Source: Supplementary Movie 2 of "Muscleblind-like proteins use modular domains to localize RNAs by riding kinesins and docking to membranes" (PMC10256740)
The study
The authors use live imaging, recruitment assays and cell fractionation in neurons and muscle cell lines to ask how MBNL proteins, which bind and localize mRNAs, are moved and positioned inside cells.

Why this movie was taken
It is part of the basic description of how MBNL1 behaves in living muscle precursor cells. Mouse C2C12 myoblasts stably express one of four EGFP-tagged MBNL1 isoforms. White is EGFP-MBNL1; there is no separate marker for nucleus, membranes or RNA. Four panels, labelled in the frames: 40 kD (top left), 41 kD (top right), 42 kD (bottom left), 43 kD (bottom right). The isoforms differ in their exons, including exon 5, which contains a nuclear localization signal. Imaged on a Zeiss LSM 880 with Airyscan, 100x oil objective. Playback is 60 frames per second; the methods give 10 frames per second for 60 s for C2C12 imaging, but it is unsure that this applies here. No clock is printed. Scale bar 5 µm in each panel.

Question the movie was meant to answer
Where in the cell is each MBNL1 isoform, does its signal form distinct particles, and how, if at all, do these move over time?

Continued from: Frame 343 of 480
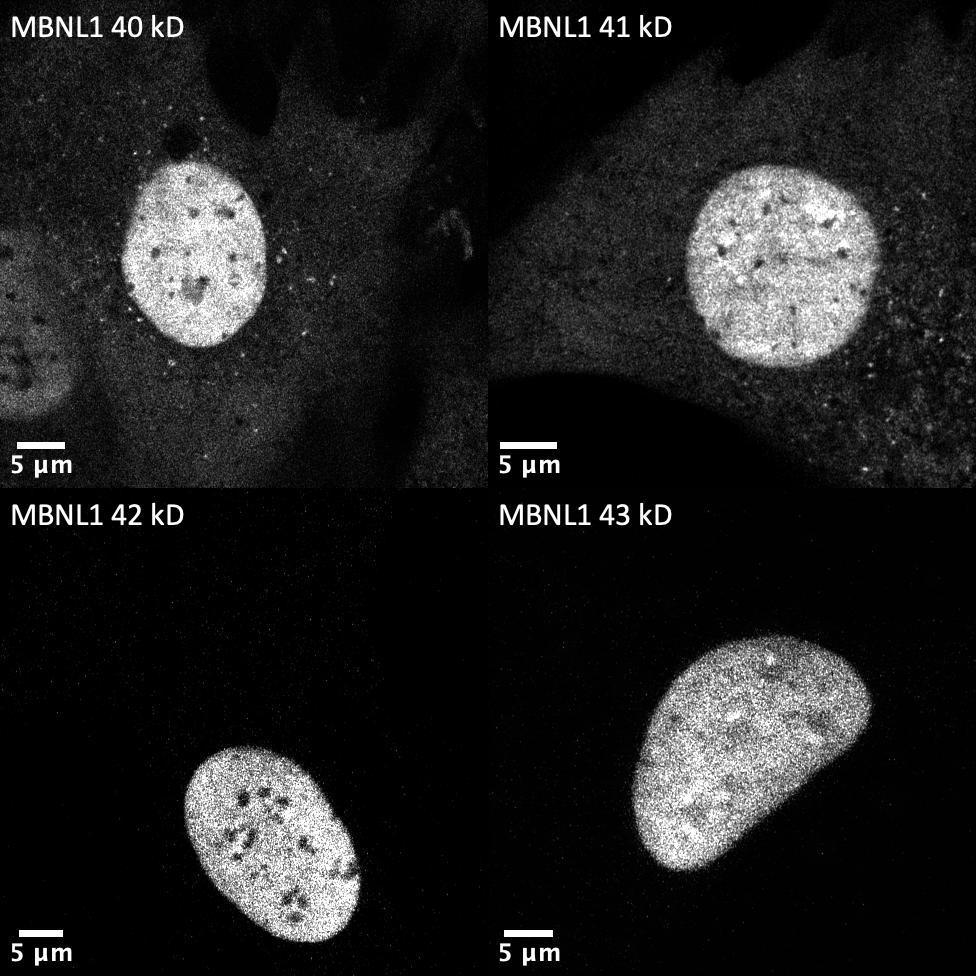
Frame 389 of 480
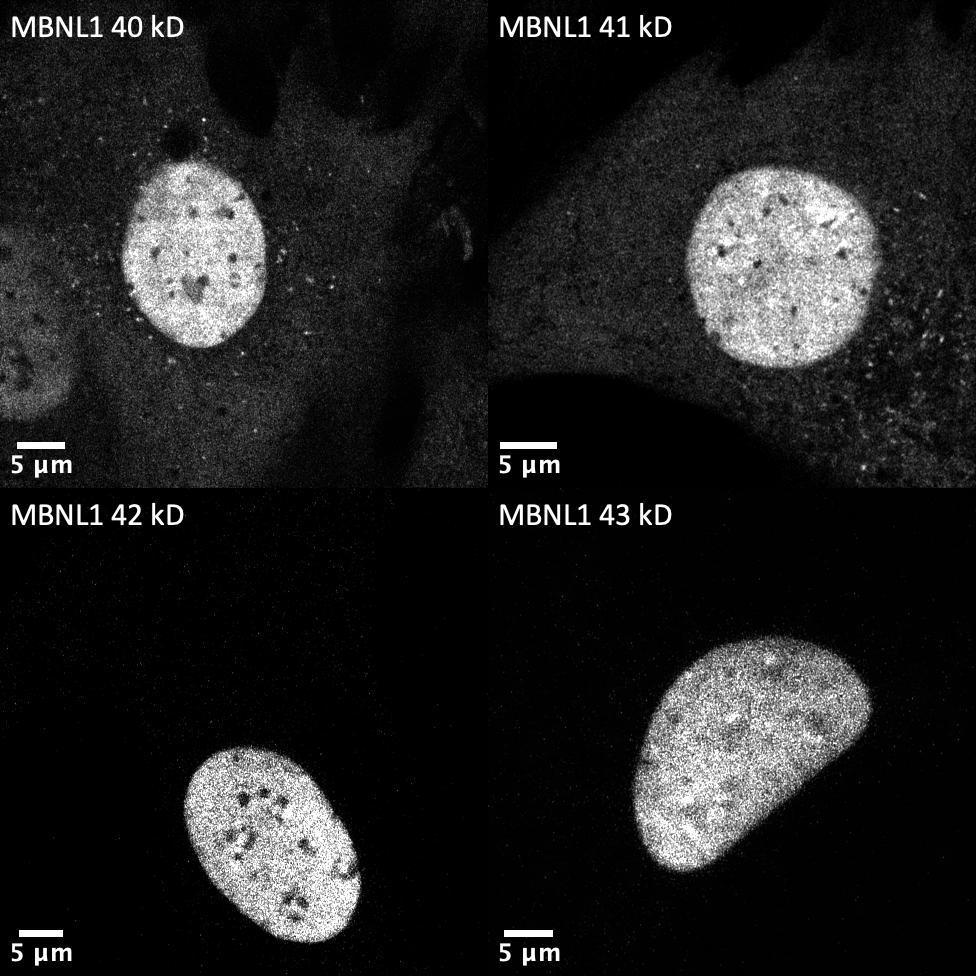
The 41 kD nucleus partly reverses its last change. At the nuclear centre MBNL1 refills the band, but the stretch between centre and the right-hand pocket stays about 15% below its surroundings, so the line shortens into a compact MBNL1-poor patch. A lasting fold now looks less likely than chromatin rearrangement, although a slight depth change could contribute. The region near the lower-left edge stays depleted, and the patch by the upper-right pocket keeps its enlarged area.

Beside that nucleus, 41 kD puncta become somewhat more distinct, within their usual zone and without visible paths in from elsewhere. Granules settling into the optical section would explain this, as would MBNL1 loading.

The 40 kD pairs remain confined. In the lobe below that nucleus the MBNL1-free body reverses direction and travels about 2 µm back, at roughly 1 µm/s at its fastest, and a nearby MBNL1 punctum moves about 1.2 µm the same way. Shared tracks or local flow could link the two, but neighbouring puncta move little. Neither 42 nor 43 kD gains a cytoplasmic pool or changes within the nucleus.

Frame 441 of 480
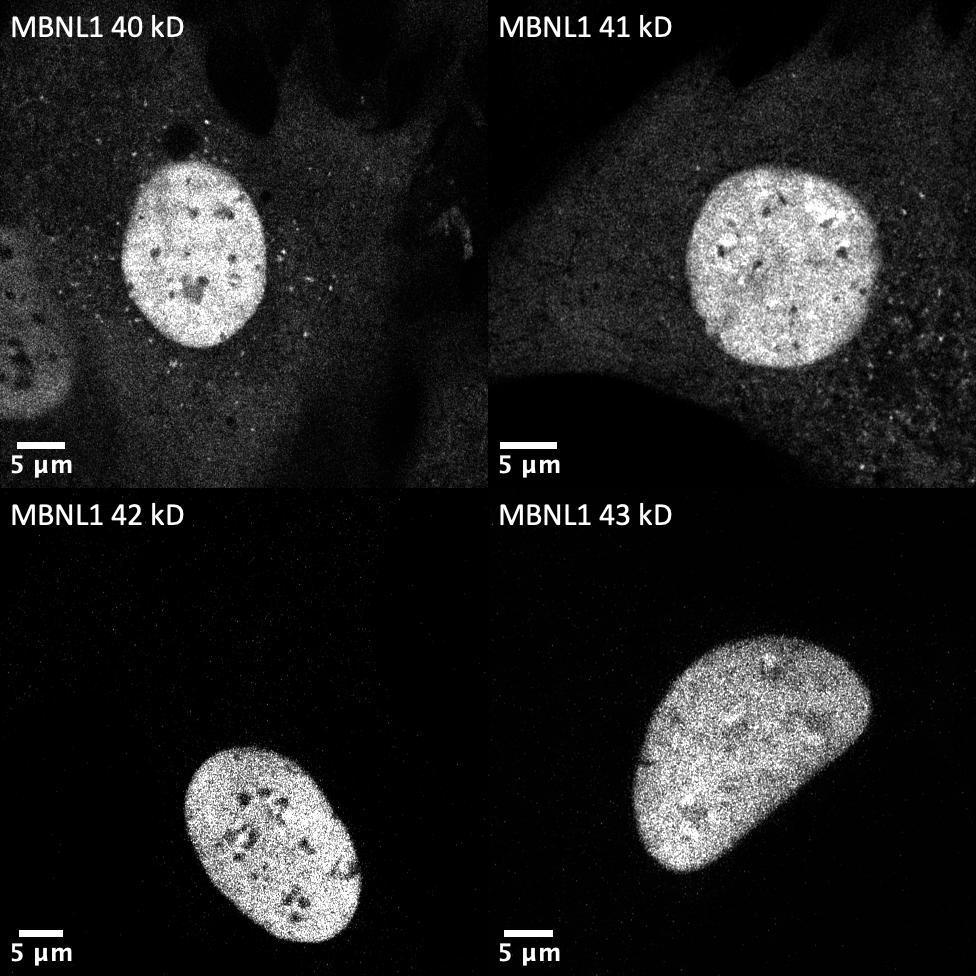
The 40 kD particles beside the nucleus stay confined for another roughly 5 s, if 10 frames per second applies. The pairs, the bright punctum off the lower right and the small group just below the nucleus all persist in place with steady brightness, so these granules neither leave nor lose much MBNL1. In the lobe farther below, puncta shift by 0.3 to 0.7 µm, and the MBNL1-free body moves about 1.2 µm along a less direct path than before, once more without carrying visible MBNL1.

Beside the 41 kD nucleus, the puncta stay about as numerous within the same zone, and the lowest outlying spot stays in place. Retention in that zone therefore continues even though individual fine puncta cannot be followed.

In the 41 kD nucleus, MBNL1 by the upper-right pocket remains spread over its enlarged area. The compact MBNL1-poor patch between centre and right-hand pocket persists, so this part of the rearrangement has now lasted through several seconds rather than flickering. The 42 and 43 kD nuclei are unchanged, and neither isoform shows a cytoplasmic pool.

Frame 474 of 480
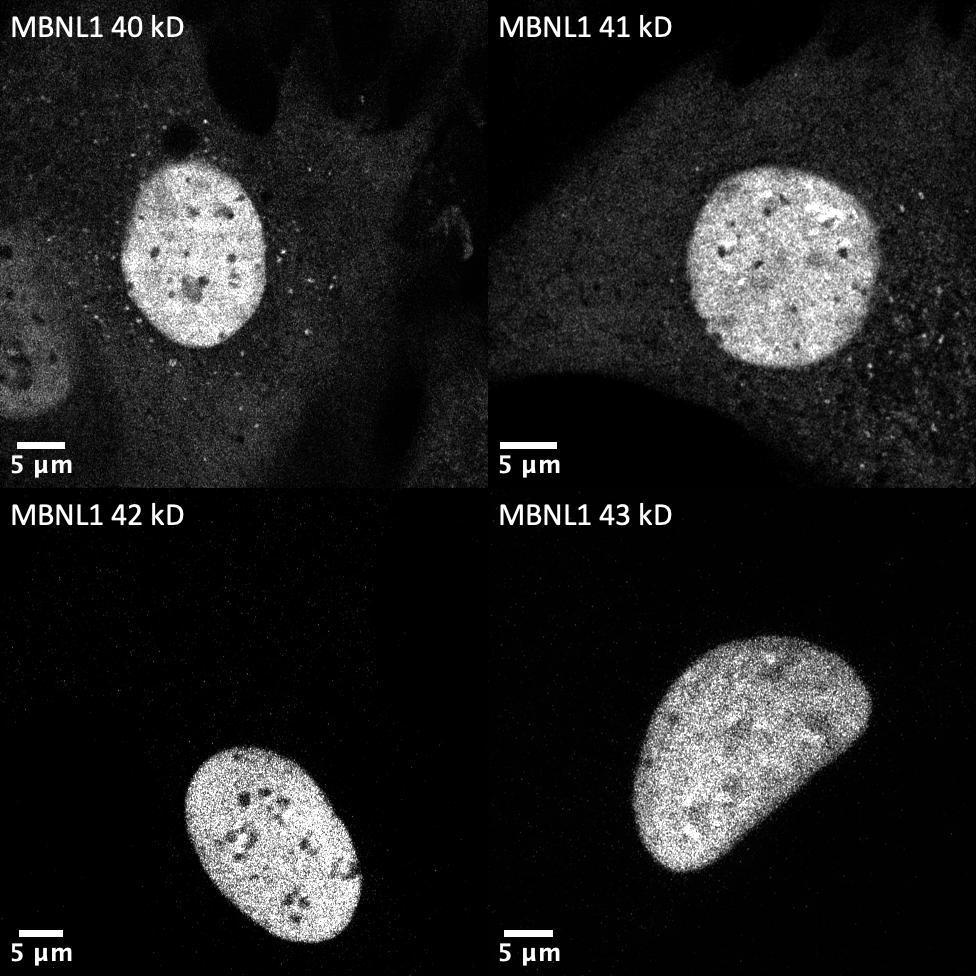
The held 40 and 41 kD particles near the end of the movie are still where they began. The 40 kD pairs beside the nucleus have kept their places for nearly the whole recording (about 47 s, if 10 frames per second applies), and so has the bright punctum off the lower right. The 41 kD puncta keep their usual zone, and the lowest spot dims gradually but stays put, through slow bleaching, a small depth shift or MBNL1 loss.

In the lobe below the 40 kD nucleus, the MBNL1-free body makes another nearly straight move of about 2.3 µm in about 3 s, away from the nucleus. Nearby MBNL1 puncta shift by less than a micrometre. Over the whole movie these puncta spread about twice as far in four times as long, the mark of diffusion, whereas particles beside and above the nucleus barely spread. Short or fast runs of dim granules could still have been missed.

The 41 kD nucleus keeps its enlarged bright patch and its MBNL1-poor patch. The 42 and 43 kD forms remain nuclear and unchanged inside the nucleus, so the isoform division looks like a maintained steady state, probably set by exon 5.

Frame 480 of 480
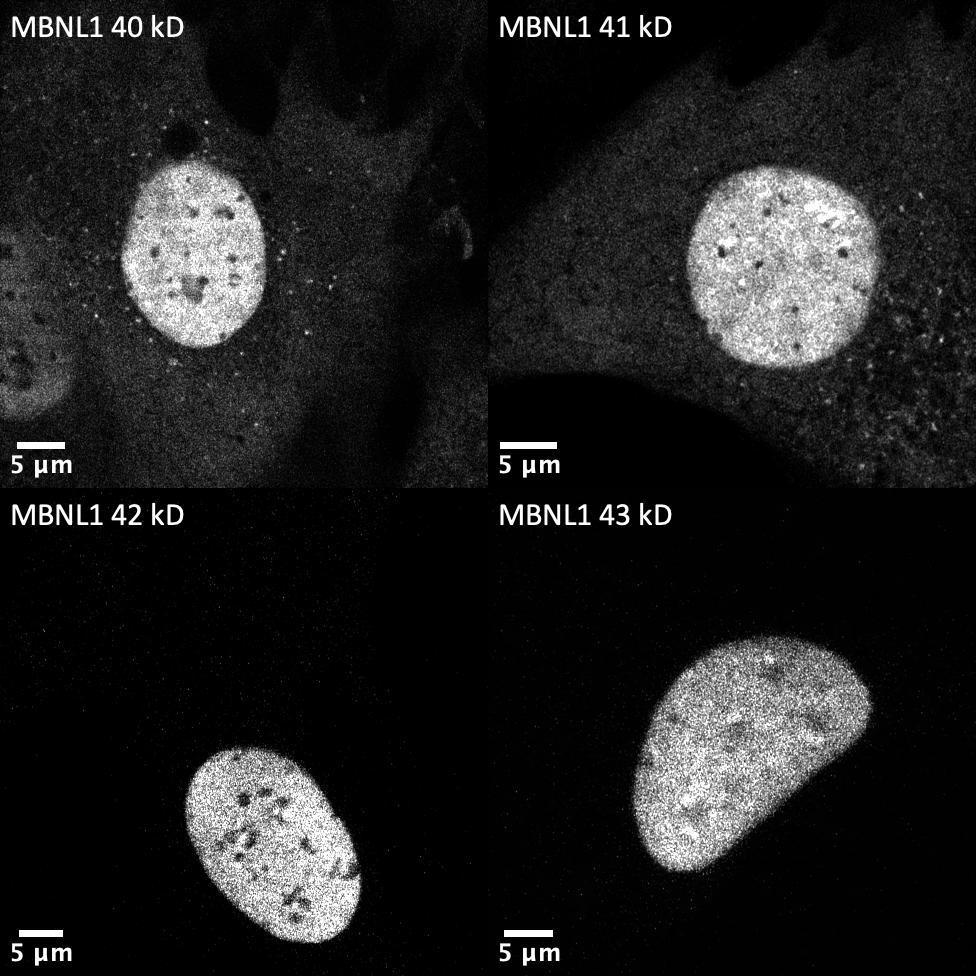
MBNL1 did not visibly change its distribution over these last six frame steps, about 0.6 s if 10 frames per second applies. The 40 kD pairs beside the nucleus, the punctum off its lower right and the outlying 41 kD spots keep their places. Steady motor transport would have covered only about 0.6 µm, so this stretch adds little against slow or brief runs; the case for tethering or caging rests on the longer intervals. Some fine 41 kD puncta blur while others sharpen, no more than local jitter or noise would produce.

The nuclear pockets and the patch by the upper-right 41 kD pocket hold too. Overall, all four isoforms are mainly nuclear, and only 40 and 41 kD show cytoplasmic particles. Most of these are confined, and a minority, clearest in the lobe below the 40 kD nucleus, wander by a micrometre or two. That fits exon 5 favouring nuclear retention or import. What holds the particles, and whether they carry RNA, remains untested here.

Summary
MBNL1 is an RNA-binding protein that, in other work, regulates splicing in the nucleus and mRNA localization and stability in the cytoplasm. Its distribution between the two compartments therefore affects which job it can do. In these myoblasts all four isoforms are mainly nuclear throughout, about 48 s if 10 frames per second applies. The 40 and 41 kD forms also keep a diffuse cytoplasmic pool, at nearly a fifth of the nuclear brightness as displayed, with puncta; 42 and 43 kD leave only about 1%. Exon 5, which published work places in 42 and 43 kD [PMC6530876], probably sets this difference. Forms without it keep a partial nuclear localization signal [PMC13041988], which may be why 40 and 41 kD still enter the nucleus.

Most 40 and 41 kD particles are held: landmark spots keep their places from frame 1 to 480. Puncta in the cytoplasmic lobe below the 40 kD nucleus instead wander by 1 to 2 µm, and a small MBNL1-free body there moves in stop-and-go steps of about 2 µm. In the nucleus, MBNL1-poor pockets mostly persist. The 41 kD nucleus, and more mildly the 40 kD one, rearranges MBNL1 locally over seconds, while 42 and 43 kD do not change beyond noise. No net exchange between compartments is visible.

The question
The movie answers this largely. Location is clear from frame 1 to 480: every isoform is mainly nuclear, and only 40 and 41 kD have an evident cytoplasmic pool, in the cells shown. Averaging all frames does reveal faint 42 and 43 kD cytoplasm, so exclusion is strong rather than absolute; display scaling may hide some of it.

Distinct particles are also clear for 40 and 41 kD, because the same spots recur in frames 1, 115, 253, 389 and 480. Beside and above the 40 kD nucleus the typical displacement is about 0.1 µm in 30 frames and 0.15 µm in 120. Below it the values are 0.3 and 0.6 µm, growing with time as diffusion does. The straightest MBNL1 moves cover 1 to 1.5 µm in 20 to 40 frames and then turn, so brief directed steps are possible but no sustained run was found. Dim, fast runs, especially in the crowded 41 kD zone, could be missed, and the timing is uncertain. The movie does not identify the particles or their tether.

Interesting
First, 41 kD puncta crowd one side of the nucleus throughout, whereas 40 kD puncta are more scattered. They may gather around a centrosome–Golgi or ER region. The asymmetry is clear in this cell; the cause, and whether it is isoform-specific, is a guess. Organelle markers, nocodazole and counts across many cells would test it.

Second, the 41 kD nucleus remodels. An MBNL1-poor patch shifts about a micrometre near frames 100 to 130, and between about frames 295 and 325 the bright patch by the upper-right pocket spreads by nearly a fifth and stays spread. The 42 and 43 kD nuclei stay still. Chromatin or RNA-rich domains may be moving. I am confident of the change, less so that it is more than depth shift, and one cell per isoform cannot show an isoform effect. Fast z-stacks with chromatin and speckle markers, and FRAP, would help.

Third, MBNL1-free bodies in the 40 kD cell behave differently. A round one about 3.5 µm across sits against the upper end of the nucleus throughout, while one about 0.9 µm across moves below it, near 1 µm/s at its fastest (frames 22 to 58, 115 to 150, 364 to 382 and 441 to 474). They are probably vacuoles, endosomes or lipid droplets. The movement is clear; motor transport is a guess. Membrane and lipid dyes with nocodazole would test it.

